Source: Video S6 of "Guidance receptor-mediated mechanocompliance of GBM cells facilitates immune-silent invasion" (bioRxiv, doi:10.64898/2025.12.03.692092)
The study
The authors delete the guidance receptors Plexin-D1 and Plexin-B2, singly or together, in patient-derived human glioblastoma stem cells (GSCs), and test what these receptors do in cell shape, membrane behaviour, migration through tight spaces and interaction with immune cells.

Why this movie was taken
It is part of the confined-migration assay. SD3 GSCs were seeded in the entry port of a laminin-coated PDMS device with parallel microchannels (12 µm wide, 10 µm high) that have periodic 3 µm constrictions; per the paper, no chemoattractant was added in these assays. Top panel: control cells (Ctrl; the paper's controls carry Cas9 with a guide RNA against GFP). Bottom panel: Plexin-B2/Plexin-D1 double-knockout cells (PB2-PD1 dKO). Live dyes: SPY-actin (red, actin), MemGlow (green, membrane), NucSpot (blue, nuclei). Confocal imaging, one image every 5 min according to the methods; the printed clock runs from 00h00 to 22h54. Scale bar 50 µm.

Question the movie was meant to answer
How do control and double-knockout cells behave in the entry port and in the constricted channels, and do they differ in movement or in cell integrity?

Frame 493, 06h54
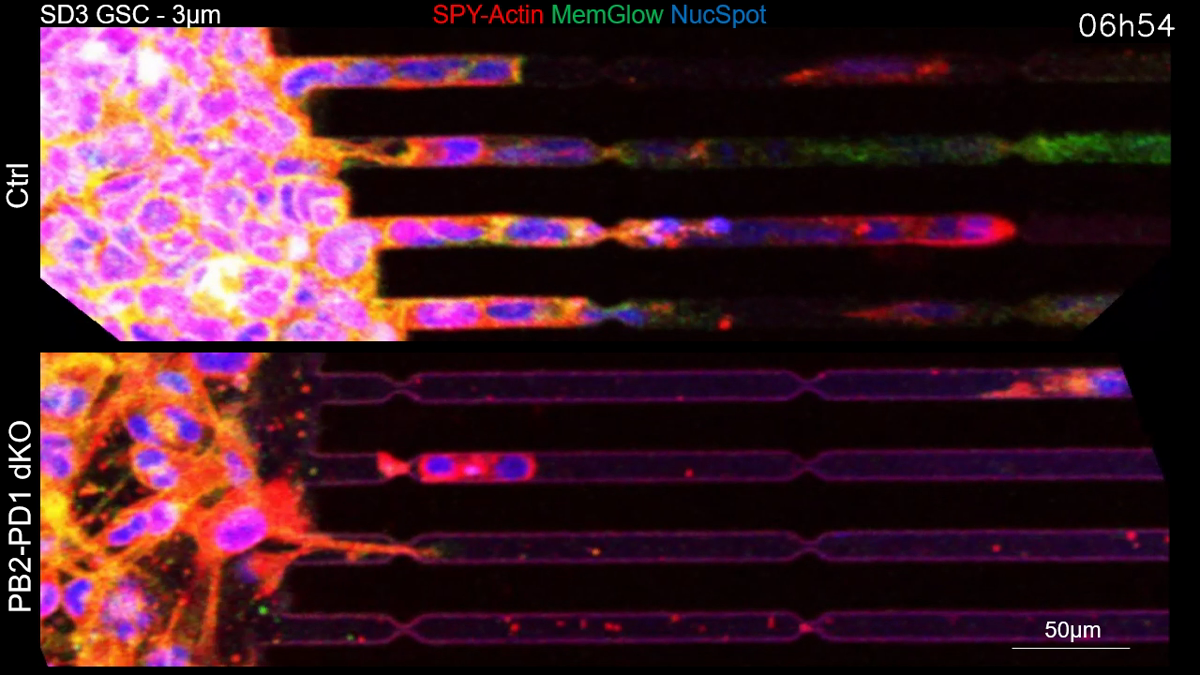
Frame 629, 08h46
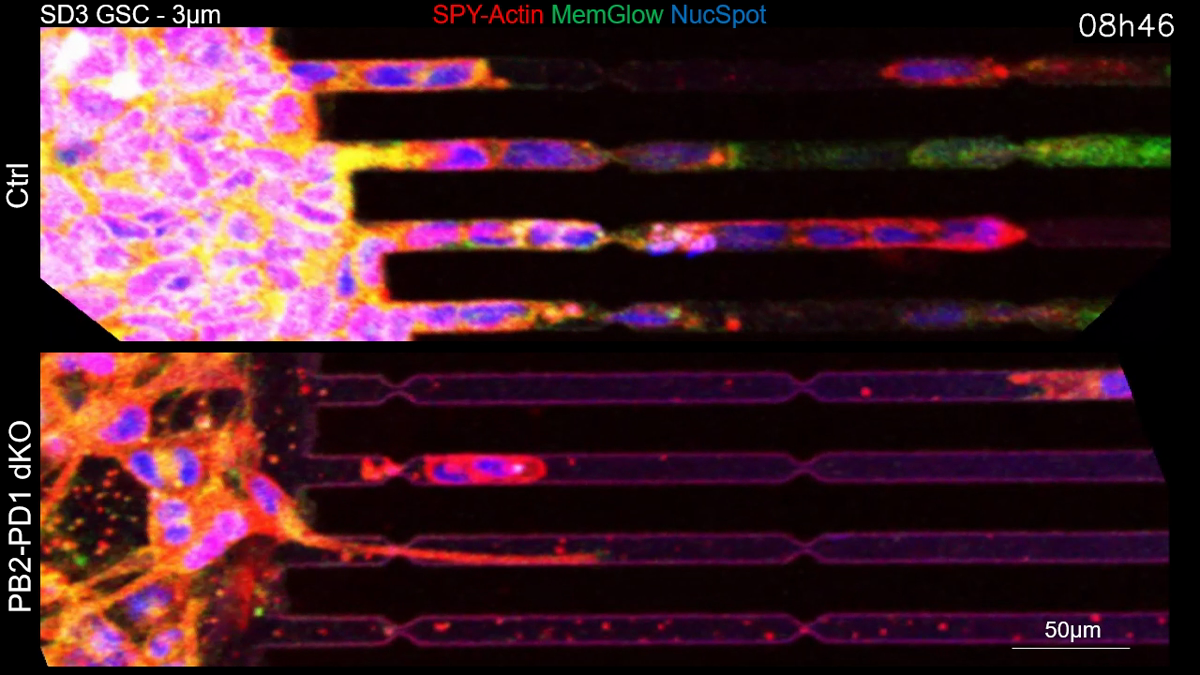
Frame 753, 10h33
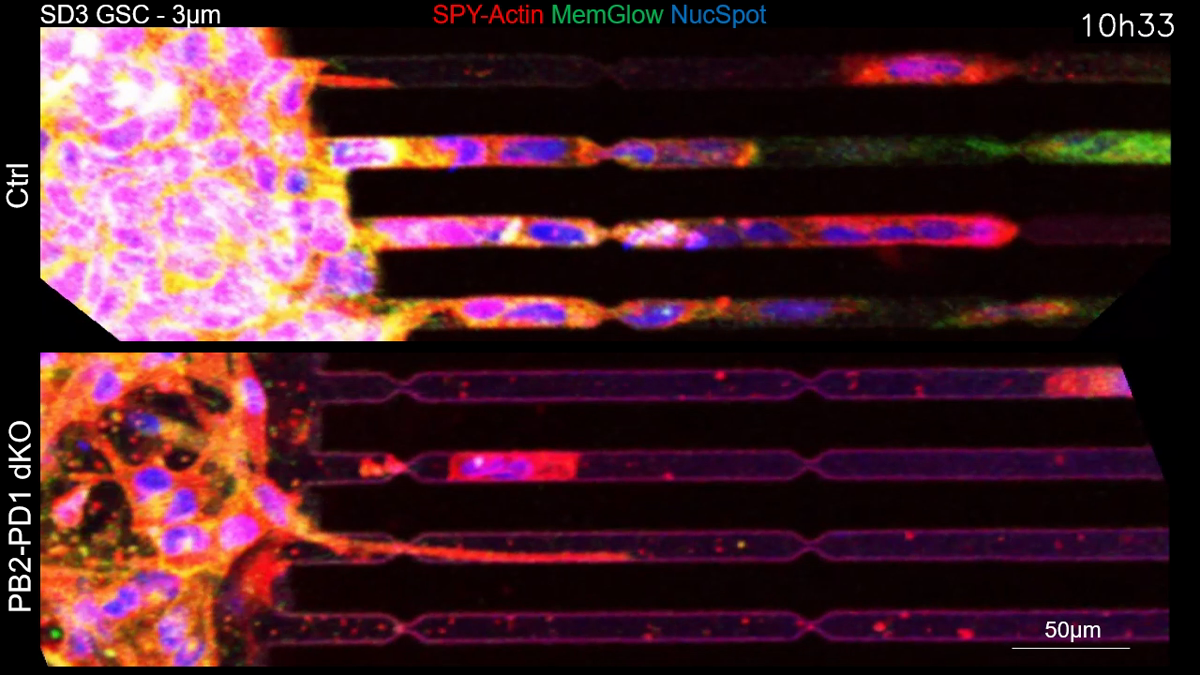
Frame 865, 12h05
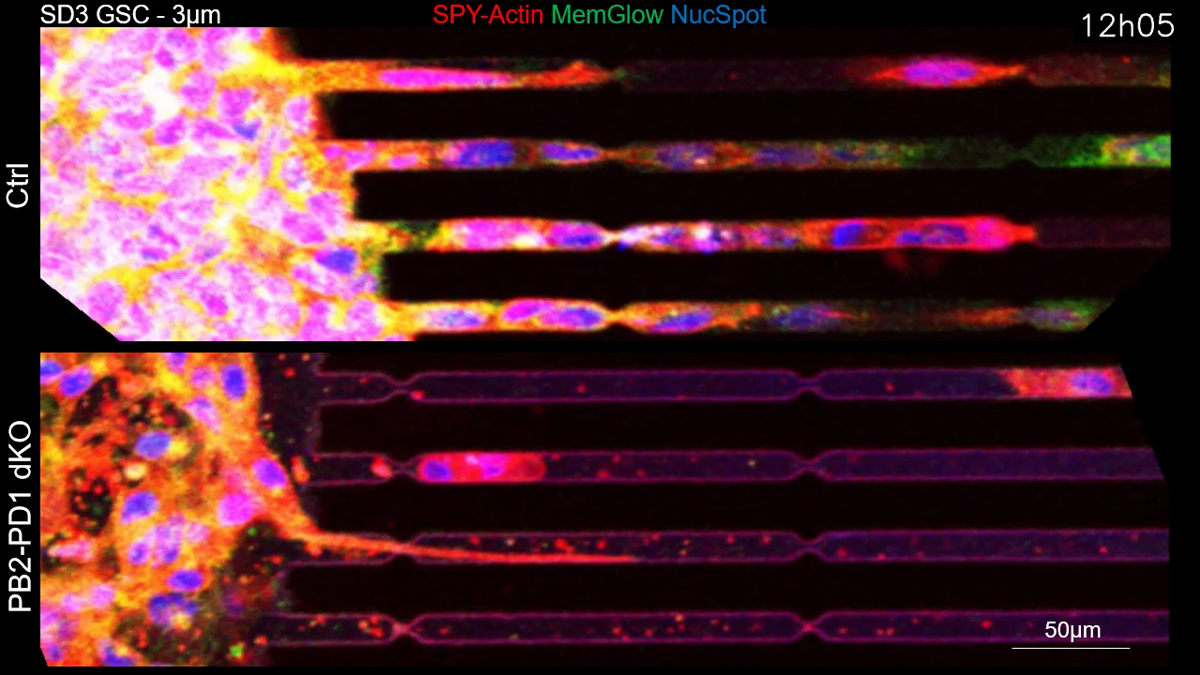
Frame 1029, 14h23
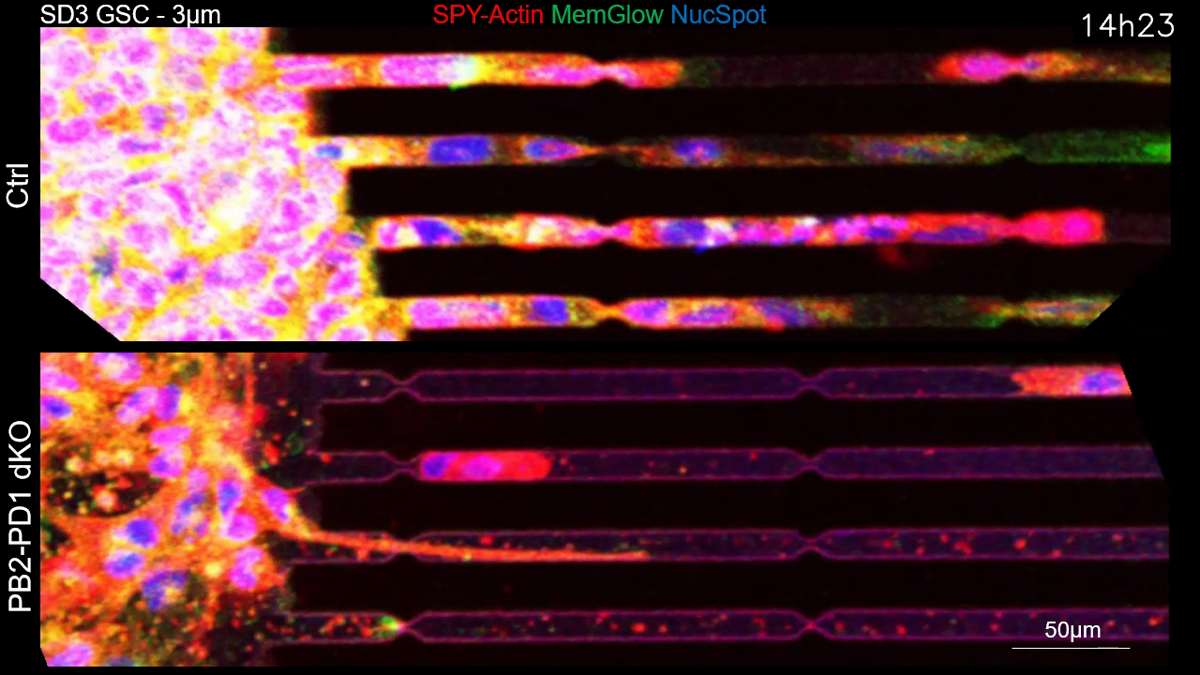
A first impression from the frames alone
Persistent paired, kidney-shaped and ring-like nuclei in the knockout port, alongside a binucleate cell in a channel. Seen: from about 05h16-09h17 several knockout nuclei sit as close pairs. One pair is concave face to face around an actin- and membrane-bright centre from about 06h38 to 09h17, with no obvious border between them. At about 17h12-19h56 another nucleus is horseshoe- or ring-like around a bright centre, with small extra nuclei beside it by 19h15. The notes report a probably binucleate cell in the second channel but not this port population. Established: paired or ring-shaped nuclei around a centrosome/Golgi area can follow failed cytokinesis, abnormal mitotic exit or cell fusion. Inference: loss of both plexins may favour cytokinesis failure, fusion or abnormal nuclear shaping, so the channel cell may not be a one-off. Control nuclei are packed and near saturation, so genotype specificity is unknown.

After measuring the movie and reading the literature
One binucleate knockout tumour cell enters mitosis
In one double-knockout panel, 1 of 3 candidate nuclear pairs behaves as a single cell with two nuclei: they stay together for about ten hours and then appear to condense together into one mitotic figure; the 1 reported 'ring' nucleus is an ordinary solid nucleus, and whether losing the plexins causes any of this is untested.

First, what is missing: no z-stack exists, the control nuclei could not be counted, and no birth of a paired cell was filmed. So cause and genotype are untested. What can be judged is 3 candidate pairs and 1 ring-like nucleus in one double-knockout movie.

One of the 3 pairs is convincing. From about 05h25 a kidney-shaped nucleus, then its partner, come into focus around a compact membrane-bright body. By eye, one outline surrounds both and no line divides them. They stay together for about ten hours; automatic tracks give 17.1 +/- 0.9 um over frames 571-772 and 12.7 +/- 0.8 um over 874-1105, ranking fourth and second of 187 neighbour pairs. Proximity is not proof, since other unexamined pairs stay close nearly as long. The stronger evidence is the end: at frames 1105-1111 both nuclei condense, and by 1117-1123 a single chromatin ring replaces them, followed by a curved plate. Condensation was measured in one nucleus only and judged by eye in the other. Two cells would be expected to make two figures. I put a binucleate cell at about 87%.

The second pair stays in contact for four hours but may be one bilobed nucleus. The third separates and rejoins, so it is probably overlapping cells.

The ring nucleus is not a ring. In the nuclear dye alone it is solid and slightly notched; bright actin and membrane over it make the ring. It later condenses and forms a metaphase plate. The small nuclei beside it are a separate lobed nucleus. Fragmented nuclei are also present.

How the binucleate cell arose was not seen. Failed division is favoured over fusion only by precedent: in filmed sarcoma lines most multinucleate cells arose that way. Plexin-B2 affects contractility and division plane in stem-cell colonies, and contractile actin assembly genes are lowered in the double knockouts, but neither shows failed cytokinesis. The control panel is too packed and saturated, and none of the five other movies offers a usable comparison.

The preprint reports fragments, slow movement and, in SD2, lower growth; I found nothing on nuclear number in its searched text or in Fig. 4. This is one unreported example of a familiar cancer-cell phenomenon. Density-matched counts and a filmed birth would show whether plexin loss matters.

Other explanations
1) Two adjacent cells or sisters (about 13% for pair A): sisters can be synchronous, but a border and two figures are expected; against it are the outline and one merged figure. For it: single focal plane, changing separation. For pair B, two cells or one bilobed nucleus together remain about as likely as binucleate.
2) Cell fusion: about 25% of the binucleate reading; no fusion event seen.
3) Ring nucleus from abnormal mitotic exit: rejected for the 1 named nucleus.
4) Overlap or colour-composite effect: explains the ring and probably pair C, not pair A.
5) Baseline binucleation in SD3 cells whatever the genotype: the default for cause (about 75%), untested. Early control images show mostly one nucleus per visible outline, which is weakly against it, but packing prevents a count.
6) Phototoxicity or dyes: less likely for pair A, which was already paired when first seen; not testable.

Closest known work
Nearest opened: PMC2669054 (passages): live imaging of two myxofibrosarcoma lines; most multinucleate cells arose by division without cytokinesis, only one apparently by fusion, and multinucleate cells were mitotically active. Same: cycling multinucleate tumour cells. Different: tumour type, no plexin, birth filmed there and not here. Left as new: one unreported example in a Plexin-B2/D1 double-knockout glioblastoma culture. PMC8517024 (passages opened): Plexin-B2 loss in human embryonic stem cell colonies alters contractility and randomises division planes; the passages returned did not report multinucleation. Titles/abstracts only: PMC9865596 (multinucleated giant glioblastoma cells after X-rays), PMC5438690 (more binucleate cells in spheroids), PMC10941482 (intact Golgi at mitotic entry causes binucleation). Two searches on plexins and division returned no paper on plexin loss and cytokinesis failure.

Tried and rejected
Ring nucleus and pair C: rejected. Guided pair A tracker after about frame 860: rejected; its partner jumped to a fragmented nucleus, so its overall mean (19.2 um) is not used. Long proximity as sole proof: rejected; unexamined pairs also last 2.6-2.95 h. Correction to my first version: the 571-772 track pair is pair A itself by its coordinates, not a pair A nucleus beside a pair B nucleus. Control counts in Videos S6 and S1: abandoned (packing, saturation, size). Birth of pair A: not found. My crop of the second-channel cell missed it, so I do not vouch for that cell being binucleate or linked to the port cells. The plate at 1615-1627 may or may not be the former ring nucleus; prolonged mitosis is not claimed.

